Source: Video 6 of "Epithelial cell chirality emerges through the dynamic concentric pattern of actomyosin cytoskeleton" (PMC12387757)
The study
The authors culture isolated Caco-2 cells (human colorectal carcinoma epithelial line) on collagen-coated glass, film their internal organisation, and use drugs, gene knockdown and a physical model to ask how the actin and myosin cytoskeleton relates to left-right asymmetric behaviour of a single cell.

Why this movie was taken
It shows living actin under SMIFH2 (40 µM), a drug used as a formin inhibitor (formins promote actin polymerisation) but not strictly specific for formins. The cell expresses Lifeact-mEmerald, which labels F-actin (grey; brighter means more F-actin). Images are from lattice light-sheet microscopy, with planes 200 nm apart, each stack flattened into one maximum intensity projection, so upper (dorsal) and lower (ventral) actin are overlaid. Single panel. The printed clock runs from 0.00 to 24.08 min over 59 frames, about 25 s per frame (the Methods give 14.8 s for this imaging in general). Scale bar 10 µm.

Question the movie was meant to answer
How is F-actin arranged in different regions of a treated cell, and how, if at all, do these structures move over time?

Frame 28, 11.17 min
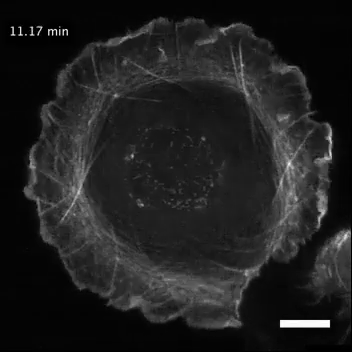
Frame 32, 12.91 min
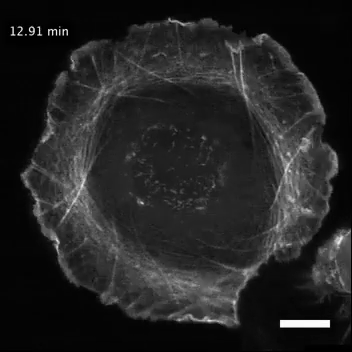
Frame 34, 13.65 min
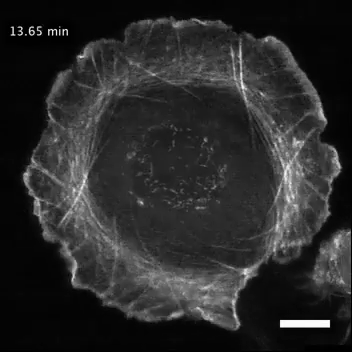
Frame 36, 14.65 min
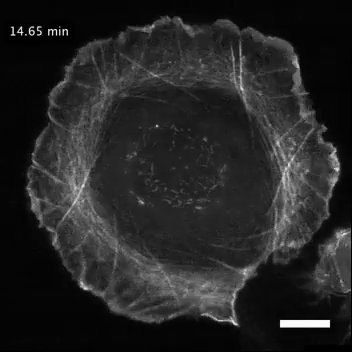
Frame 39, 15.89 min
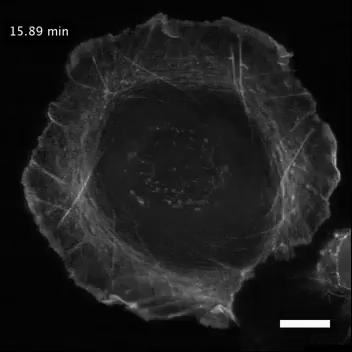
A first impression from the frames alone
The retreating notch is accompanied by a two-sided rebuild of the stress network: a fan on one side and oblique bundles on the other. Seen: the notch margin retreats by about 6.5 µm over the movie until a concave bundle borders it. Late in the movie the right lower ring, first mostly parallel circumferential bundles, becomes a fan of straight fibres spreading from the right junction to the margin by the upper notch corner (clear by 20.85–23.33 min). On the other side, the horizontal bottom arc of the early frames is replaced by oblique bundles running toward the lower notch corner. Established: cells bridging non-adhesive gaps carry concave edge bundles anchored at adhesive corners. Inference: one local loss of spreading may re-route tension through the corners and turn a near-circular ring into a polarised network, even under SMIFH2.

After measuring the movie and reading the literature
Actin fibres turn on both sides of notch
In one drug-treated cell, as a dent in the edge deepens over 24 minutes, mainly by one side sliding back, the actin fibres flanking it swing about 20–25 degrees in opposite directions, each toward its corner of the dent; why they do so was not tested.

Three tests that the mechanism needs could not be run: adhesion and myosin imaging, single planes of this cell, and cutting of the notch bundle. A fourth, correlation after removing slow trends, gave only a weak link for one side (rho -0.42) and none for the other. What follows is therefore a description of one notch in one cell, with a preferred but unproven explanation.

The cell is a disc with an actin ring and a dent near a neighbour. The dent deepens by about 6 µm on average and 8 µm at its deepest azimuth. Fibres above it turn about 20° one way and fibres below it about 24° the other way, measured in a region common to the frames. The three sectors of 24 with the largest change in orientation vector flank the dent. Top and right controls hardly turn; the left turns 15° while losing order. Several other, less ordered sectors also change by 16–21°, so the angle alone does not single out the notch.

Two corrections to the first reader: the fan is partial, with no net gain in convergence on a junction, and crossing and radial fibres were there early. Also, the dent opens one-sidedly: its clockwise corner slides from 48° to 71° while the other ends near where it began.

Half of the retreat is done by frame 25, and half of the turning by frames 36–40. The best reading, at about even odds, is that fibres losing their margin realign toward the remaining corners. Clockwise ring flow, reported in the paper and visible here, does not by itself explain opposite turning, but may explain the one-sided opening. General disorganisation of the ring remains a rival.

No other movie repeats the two-sided change (0 of 4 viewed). One DMSO control indents with a splay of fibres to one corner, seen by eye only and starting no later than the indentation. A shallow notch in another treated cell passes with no rebuild; two more are indecisive. Whether SMIFH2 matters is open.

The figures of this cell do not analyse the notch, and keyword searches of the text found no mention. The nearest paper opened describes concave arcs between adhesive corners. What is left is a measured time course of one spontaneous case, and an untested idea that ring handedness decides which side gives way.

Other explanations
1. Clockwise ring flow alone sweeps fibres and the lower notch edge (0.2). For: ring features move clockwise, the notch opens on its clockwise side, and the paper reports passive clockwise movement of radial fibres' proximal ends. Against: the lower ends of the fan swing the other way. Flow may explain the one-sided opening.
2. General ring disorganisation over time, with the notch incidental (0.15). For: angle changes and falling coherence elsewhere, including left control -15°; weak detrended coupling. Against: the flanking sectors rank highest of 24.
3. Geometry or selection: fibres of one orientation are lost with the margin (0.1). For: the ring once ran to the early notch corner and long crossing fibres disappear. Against: same ranking with a common mask at three erosions.
4. Projection: bundles from another height become visible (0.05). Planes for this cell are not available, so it is untested; mean brightness changes little (fan 64 to 62; bottom 75–90 sector 73 to 77; bottom 60–75 sector falls 76 to 64).
5. Drift or flicker (under 0.03): corrected or excluded.
A SMIFH2-specific effect can be neither shown nor excluded: the DMSO likeness is one cell and one side.

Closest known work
Nearest: PMC8391736 (opened by keyword). U2OS cells on structured adhesive patterns form invaginated actin arcs spanning non-adhesive gaps, even without myosin IIA. Same: concave edge bundle between adhesive corners. Left as new here: a time course of one spontaneous notch with opposite turning of flanking fibres; the passages I read do not show that, but I did not read the whole paper.
PMC6432717 (opened by keyword): actin on round islands goes from circular to radial to chiral to linear; non-keratinocyte epithelial cells stay circular. Differs: whole cell, confined, no local edge retreat.
PMC12387757 (source, opened by keyword): ring flow and passive radial fibres; no notch found.
PMC12527913 (abstract opening only): concave purse-string and convex crawling edges in epithelial gaps.
PMC4714978 (abstract opening only): arcs fuse during centripetal flow into contractile bundles.

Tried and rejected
The point-convergence fan index, expected to rise, was U-shaped, so 'fan from one junction' is only partly right. Fixed boxes gave +28° for the bottom corner but included margin changes; replaced by a common mask. The raw correlation of notch depth and bottom angle (rho -0.93) is two monotonic trends and vanished on detrending; not used as evidence. Angle change alone as proof of notch specificity was dropped, because less ordered sectors elsewhere change by similar amounts. Areas and the centroid in frames 1–2 and 58–59 suffered mask leaks. The early gap edge at r = 130 px was undefined, and the r = 145 px arc is partly limited by the search window. Sector averaging missed the DMSO splay.

